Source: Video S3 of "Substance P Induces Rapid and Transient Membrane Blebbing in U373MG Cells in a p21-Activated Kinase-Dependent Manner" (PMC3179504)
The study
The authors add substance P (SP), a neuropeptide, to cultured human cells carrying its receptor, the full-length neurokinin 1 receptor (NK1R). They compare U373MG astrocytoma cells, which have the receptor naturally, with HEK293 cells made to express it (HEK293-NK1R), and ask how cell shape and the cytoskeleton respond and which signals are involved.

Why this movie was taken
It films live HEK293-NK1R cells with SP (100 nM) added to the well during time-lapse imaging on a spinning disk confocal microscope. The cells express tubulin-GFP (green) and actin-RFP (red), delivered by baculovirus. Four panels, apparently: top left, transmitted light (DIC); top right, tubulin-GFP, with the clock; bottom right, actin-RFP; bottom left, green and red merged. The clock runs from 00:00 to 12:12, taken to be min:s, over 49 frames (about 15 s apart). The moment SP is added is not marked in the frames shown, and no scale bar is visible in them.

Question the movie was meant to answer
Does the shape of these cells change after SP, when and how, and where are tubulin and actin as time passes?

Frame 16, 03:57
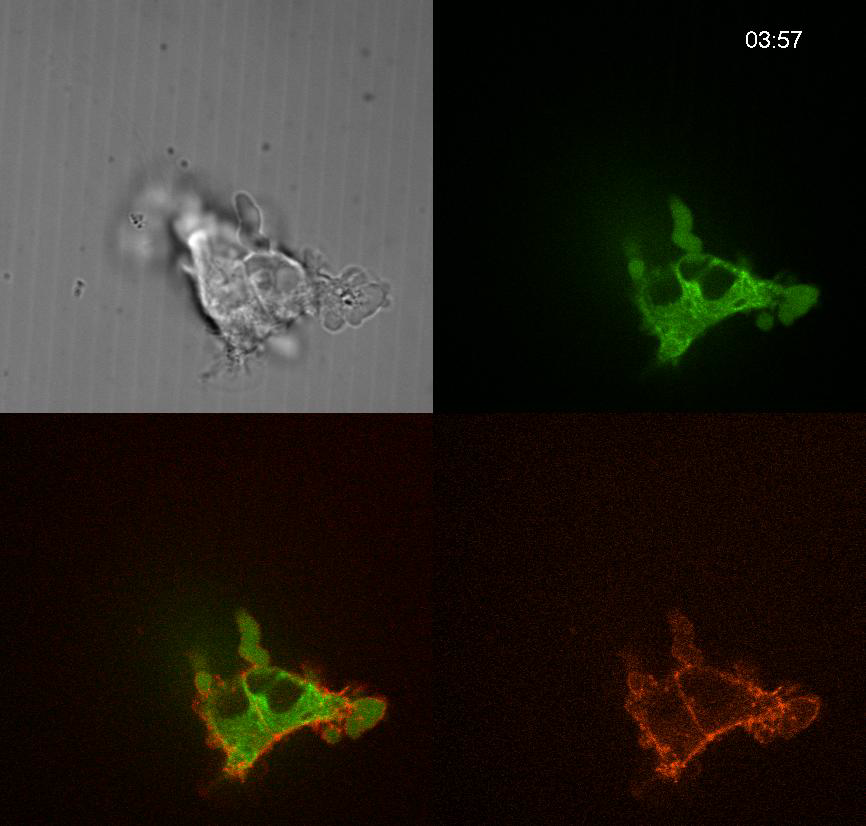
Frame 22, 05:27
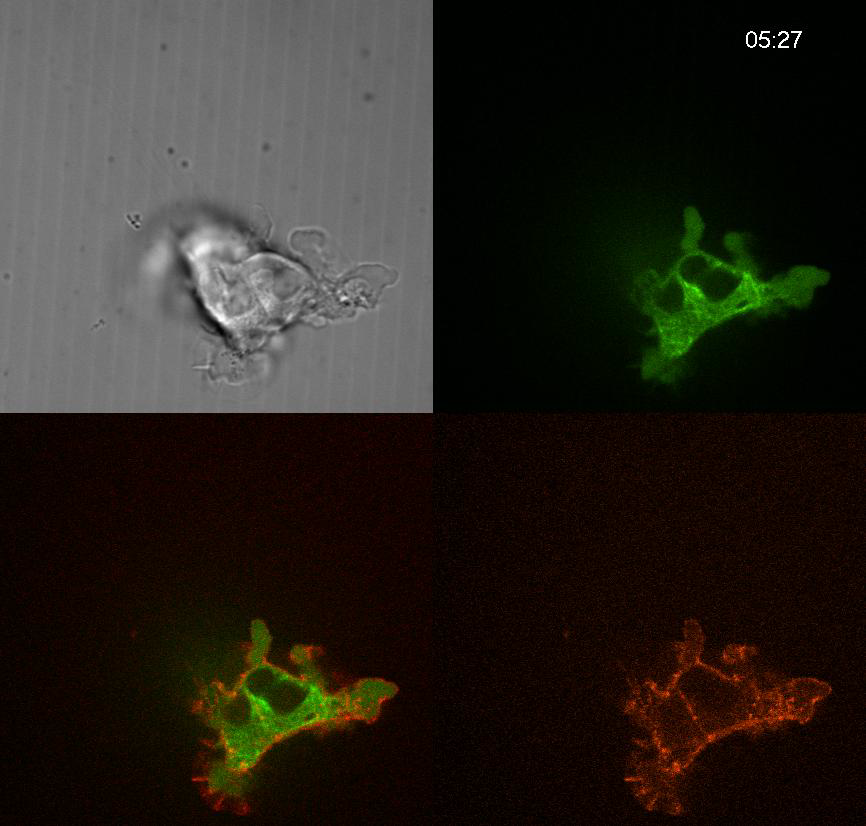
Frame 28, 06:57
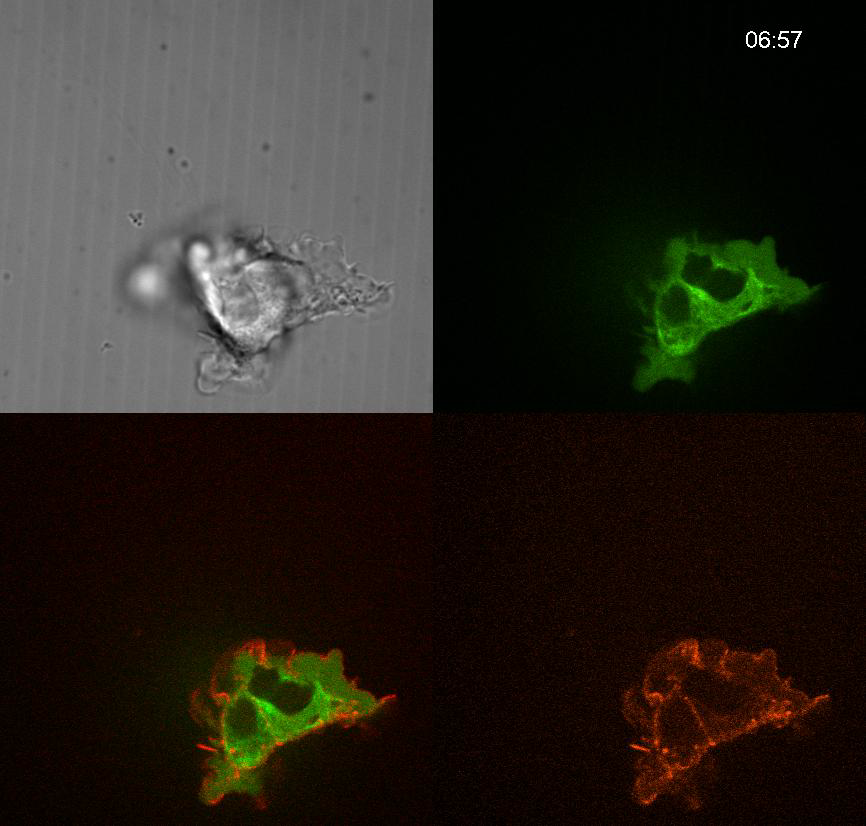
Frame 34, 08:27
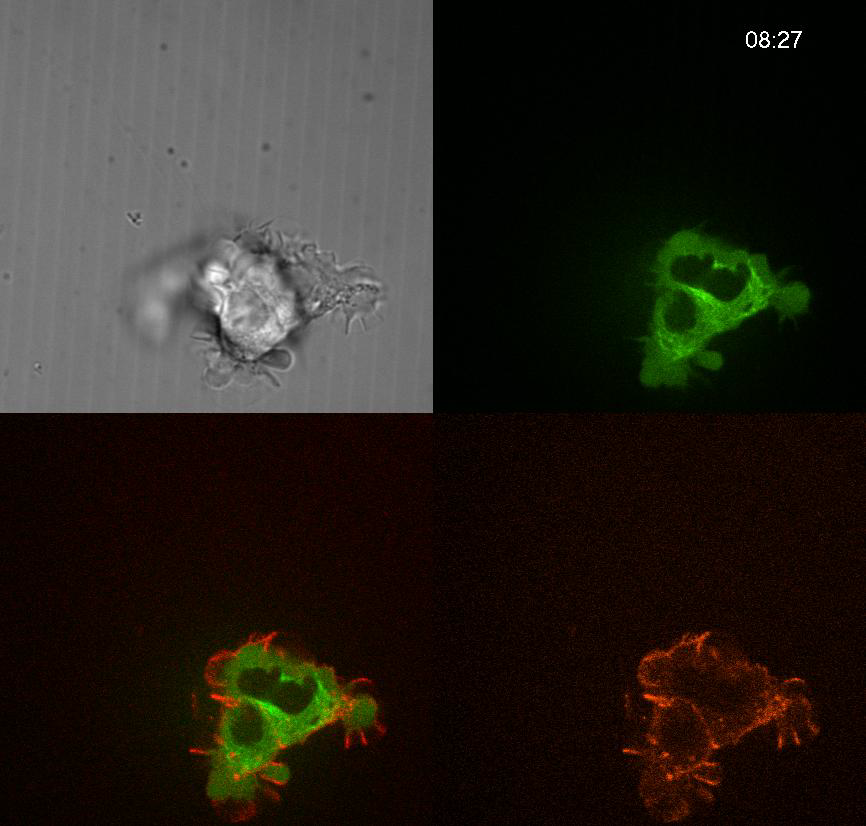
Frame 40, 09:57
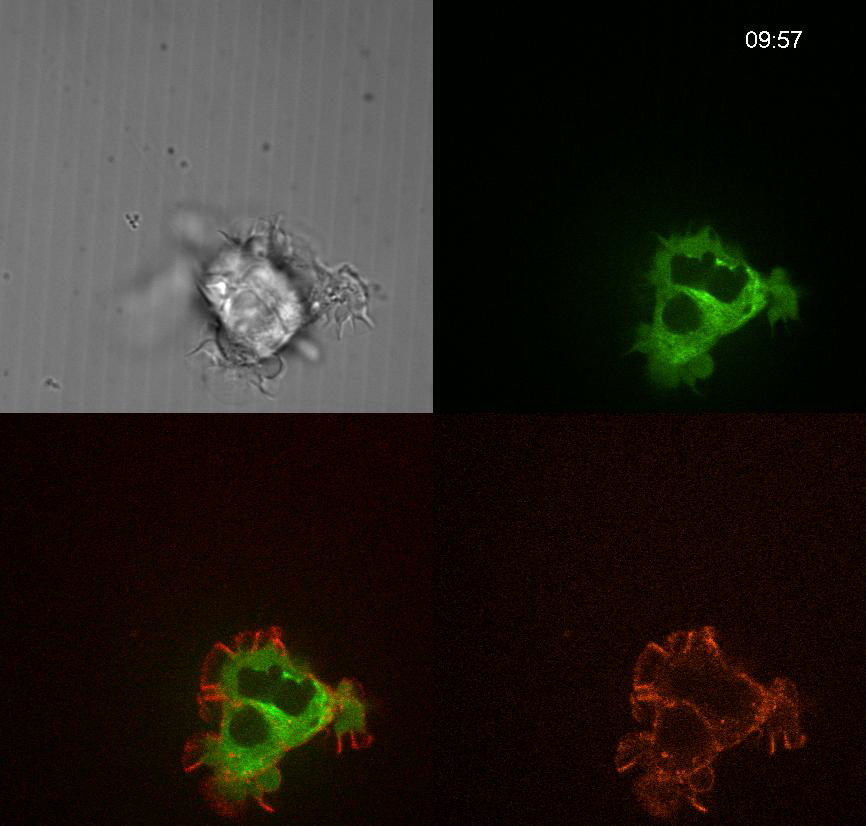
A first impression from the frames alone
In-plane blebbing on the concave side becomes clear only after the actin cable is patchy, although blurred lobes sit above it earlier. Between about 02:42 and 08:00 the in-focus blebs arise mainly at the arm tips and upper margin. On the concave side only a blurred, out-of-plane lobe is seen (about 03:12 to 05:57). The first clear smooth tubulin-filled bleb at this edge appears within 15 s at 08:27, after the cable has become discontinuous, and a blurred body reappears nearby from about 08:57. A thick cable may suppress basal blebbing and divert pressure upward, with failure where the cable thins (inference). That the same side yields lobes twice also suggests a persistent weak site. The sequence is a single case.

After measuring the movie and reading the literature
Late bleb grows between actin spikes
In one group of shrinking cells treated with substance P, a bubble-like bulge appeared within one 15-second frame on the inward-curved edge, but at a spot where small actin spikes had already gathered and not at the weakest part of the edge's actin band, so this one event does not support the idea that a restraining cable gave way.

Substance P makes these cells contract, round up and bleb. The first reader noticed that the concave edge between the lower foot and right arm, lined by an actin band spanning two cells, seemed free of in-focus blebs until 08:27, when the band had become patchy, and proposed that the band had been holding blebs back. The decisive tests (3D imaging, cutting the band) cannot be run here, and the evidence is one event.

The events are mostly real. A blurred body stands outside this edge in transmitted light from frame 12 to about 21, with almost no tubulin in the confocal plane. A smooth tubulin-filled bleb then appears between frames 33 and 34, from 76 to 462 pixels in one step, and is clear in transmitted light. A second blurred body follows from frame 35. The band becomes more uneven, with gaps from frame 30, though about a fifth of its brightness loss matches a general fall in actin signal.

Two details fail. A round in-plane bleb was already present on the same side under the right arm at frames 13-19, beyond the end of the gap-free band. And the late blurred body lies 20-30 pixels away, past the cell boundary.

The explanation fares worse. The weakest stretch was mid-edge, which made no in-plane bleb by frame 40; the bleb arose where ridge actin was 1.15-1.84 times the mid-edge. Measured only inside the edge, the site equals the mid-edge and drifts downward beforehand, so slight thinning is not excluded. In the area the bleb would fill, actin rose from 5 to 45 before tubulin arrived, and the images show short spikes that then border the bleb.

Does actin usually come first? Among 14 blebs in this movie, the site held more actin than matched positions in 9. In the first wave it was 1 of 6, later 8 of 8, a split made after seeing the data, with neighbouring events and leftover actin from earlier lobes. Spikes are therefore not required, and whether they guide late blebs is untested.

The simplest account is an ordinary pressure-driven bleb that formed low at a spiky foot and so fell in the imaged plane. In one HEK293 panel of Video S4 an early bleb sits near a concave junction; no other movie shows actin. The paper reports tubulin in blebs, actin near the membrane and new adhesion points, not bleb placement. Actin-rich bleb sites are known in germ cells, and blebs at concave edges without cortex rupture in Dictyostelium.

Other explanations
1. Cable failure releases basal blebbing (first reader). For: 1 event follows rising CV and gaps; inner-band actin at the site drifts to the 23rd percentile. Against: the weaker mid-edge gave no in-plane bleb by frame 40; base ridge actin is average or higher; an in-plane bleb beside the intact cable at frame 13. Likelihood 0.12.
2. Focal-plane effect only: blebs form at all heights and the section cuts some. For: blurred lobes in DIC with no tubulin in plane before and after. Against: does not explain position. Likelihood as main cause 0.15.
3. Persistent weak site. For: early lobe and late bleb centres within about 15 px. Against: the height and base of the early lobe are unknown, the cell moved, and the late blurred body is 20-30 px away past the junction. Likelihood 0.06.
4. Artefact of bleaching or splicing. Against: DIC and green agree, the clock is regular, noise is constant. Under 0.02.

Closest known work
Nearest opened paper: PMC7588466 (keyword passages): in zebrafish germ cells, bleb sites correlate with actin-rich, actomyosin structures (4 cells, 20 blebs in one figure), and the authors suggest the cortex may tear there. Same: actin enrichment at a bleb site. Different: cell type, spikes at a basal edge, one event here. Left as new: only the timing in one HEK293-NK1R bleb, with 9 of 14 across the movie. PMC3179504 (source, opened): same movie, no site analysis. PMC5532237 (opened, passages): Dictyostelium blebs favour concave regions without cortex rupture, though some concave regions do not bleb. PMC5709380 (opened, passages): model in which a weakened cortex patch above a critical size gives a bleb; the general form of the first reader's idea. PMC3443220 (opened, passages): same group's HEK293 blebbing and microparticles; no edge or actin analysis seen. PMC6056535 and PMC4397908: not opened, abstracts in search only.

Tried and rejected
Cable gap as predictor of bleb site: no for the whole ridge, no difference for the inner band. Actin build-up as a general forerunner of blebs: no, 9 of 14 overall and 1 of 6 in the first wave. One persistent blurred lobe: no, it fades and the later one is elsewhere. Edge values from frame 44 discarded as the path jumped; lobe-detector values at frames 22-29 belong to the foot lobe.

